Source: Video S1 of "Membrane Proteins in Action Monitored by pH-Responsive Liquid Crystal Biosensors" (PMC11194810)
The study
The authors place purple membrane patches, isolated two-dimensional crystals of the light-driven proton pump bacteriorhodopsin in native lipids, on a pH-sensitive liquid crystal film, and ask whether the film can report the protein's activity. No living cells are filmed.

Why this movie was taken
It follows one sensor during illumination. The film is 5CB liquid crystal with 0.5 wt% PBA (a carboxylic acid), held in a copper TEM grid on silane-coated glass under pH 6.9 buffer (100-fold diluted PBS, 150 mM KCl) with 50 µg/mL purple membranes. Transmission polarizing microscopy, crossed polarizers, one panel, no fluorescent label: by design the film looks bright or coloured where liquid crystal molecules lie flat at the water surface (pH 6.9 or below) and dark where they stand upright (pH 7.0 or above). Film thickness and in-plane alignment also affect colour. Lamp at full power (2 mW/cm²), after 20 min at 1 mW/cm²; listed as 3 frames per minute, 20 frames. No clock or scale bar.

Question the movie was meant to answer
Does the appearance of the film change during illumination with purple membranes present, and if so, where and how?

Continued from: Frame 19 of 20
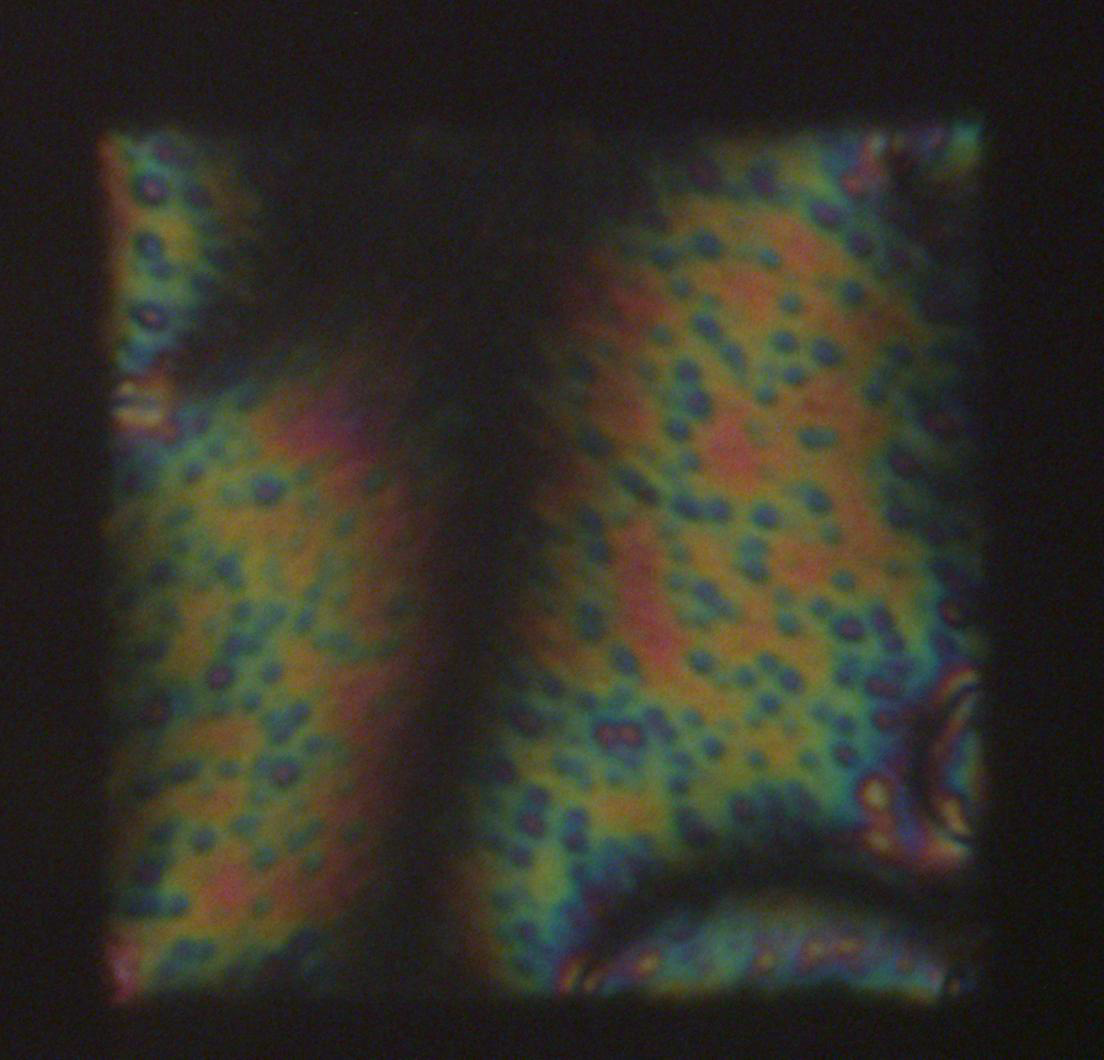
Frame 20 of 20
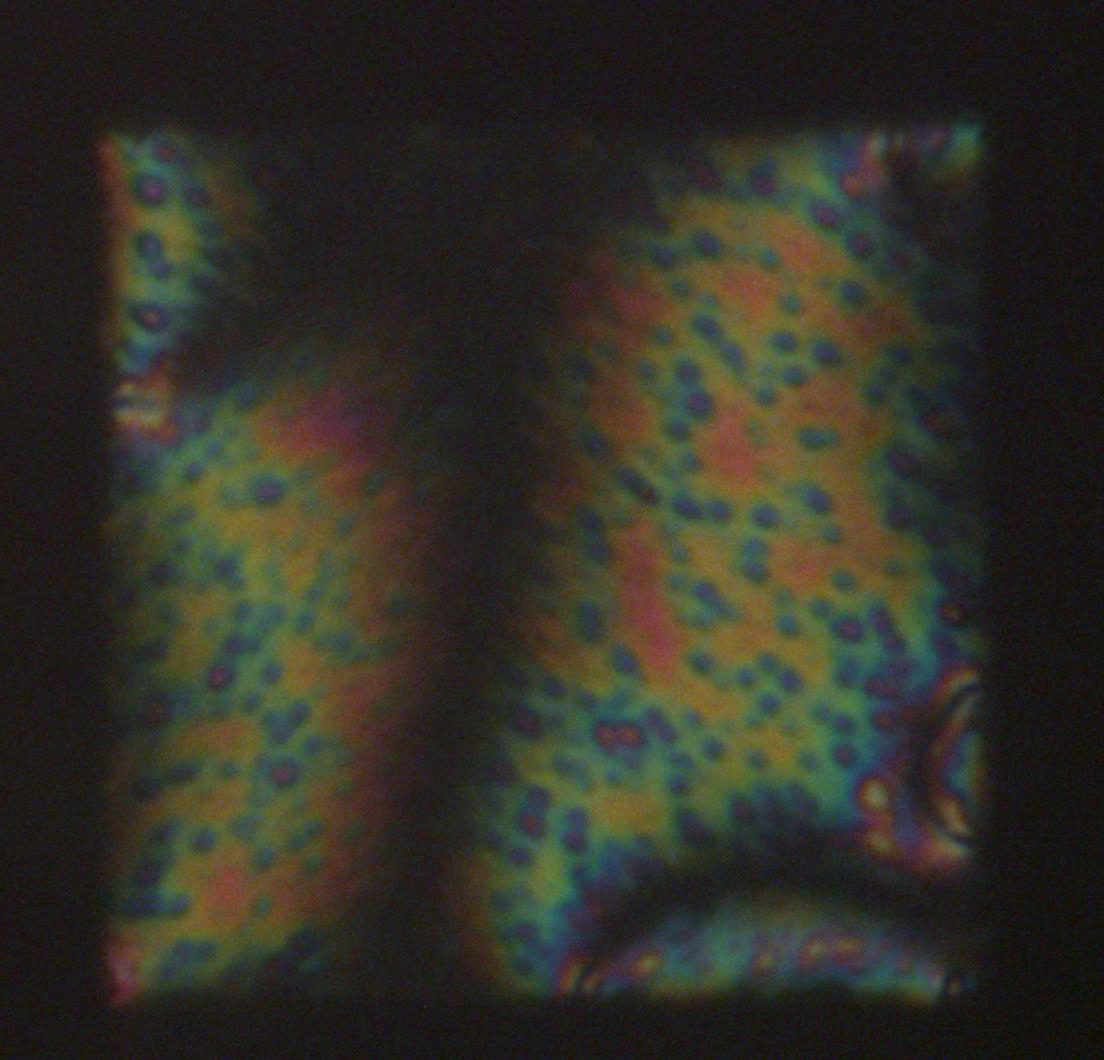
The film ends the movie with 5CB probably still tilting upright, at the spots and between them. Over these last 20 seconds the spots, paired lobes and dark bands stay in place, while spot centres and the film between them both take a further small step in the direction that fits falling retardance. One step alone could include flicker, but it continues the trend of the preceding minutes, so the response has not reached its end point.

Over about six minutes of brighter light, the film changed fastest in the first 20 seconds and then gradually, at discrete spots and across the film between them. The spots fit membrane patches held at the interface and locally shifting anchoring, perhaps because bacteriorhodopsin removes protons and leaves PBA deprotonated. The movie alone cannot separate pumping from lipid or membrane adsorption, or exclude some warming in the background. Matched dark, membrane-free and inactive-protein controls, plus recovery after light-off, would test that.

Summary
Bacteriorhodopsin uses light to move protons across purple membrane. These patches are open, so a sensor signal probably requires patches held at the film with a preferred orientation. The film reads protons through PBA, which stands 5CB upright when it loses its proton. If cytoplasmic faces met the film, pumping would take up protons there and favour upright 5CB.

At 0 min the film was strongly birefringent with faint spots. The largest single step came in the first 20 s: spots and the film between them both moved along the interference colours, a spot in the lower film became a persistent pair, and a new spot appeared by the right grid edge. The order fits falling retardance, so 5CB was probably tilting upright. After the first minute the film between spots kept moving at a slower but fairly steady pace to 6 min 20 s (frame 20), with no plateau. Another pair of spots appeared in the left-hand domain within 20 s, between frames 11 and 12. The broad dark bands, probably alignment features, largely held, and no film-wide switch to dark occurred.

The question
The movie partly answers it. The appearance does change: frame 1 against frames 7, 13 and 20 shows stronger spots and a large cumulative shift between them, in both domains. Local contrast is strongest at spots, and centres furthest along the series lie near edge defects. How is less certain. Colour order supports partial tilting of 5CB, but thickness, alignment and temperature could contribute. Why is not answered. Pumping, lipid or membrane adsorption, and warming all remain possible because the movie shows no dark, membrane-free or inactive-protein control and no recovery after light-off. A companion film with membranes at pH 7 starts dark and gains bright patches, covering under a tenth of its area by the end. That is the opposite anchoring change, so adsorbed lipid favouring upright 5CB would not by itself explain both films. Differently oriented patches could, but so could membranes disturbing the anchoring.

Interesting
1. Spots stay discrete for six minutes while strengthening, and more become detectable. They may be membrane patches pinned at the interface, or lipid-rich or PBA-rich domains; lipid vesicles fusing with other 5CB films also make separate upright islands (PMC13143827). Confidence is high for persistence, low for identity. Fluorescently labelled membranes, imaged alongside polarization, would test this.

2. A few sites change abruptly within 20 s: the paired spot and the right-edge spot between frames 1 and 2, and a pair in the left-hand domain between frames 11 and 12. All persist, and the lobes of the first pair stay separate. Patches may have docked without fusing; hidden patches becoming visible is also possible. Confidence is high for the steps, low for docking. Faster imaging of labelled patches, with and without light, would distinguish these.

3. Film between spots in the left-hand domain runs somewhat ahead of the upper right-hand domain, most clearly between 1 and 2 min, although both shift throughout. This could reflect more bound membrane, thinner film or different starting tilt, so it need not mean more pumping. Confidence is moderate for the difference, low for its cause. Mapping retardance, thickness and membrane density together, then comparing active with inactive bacteriorhodopsin, would test it.

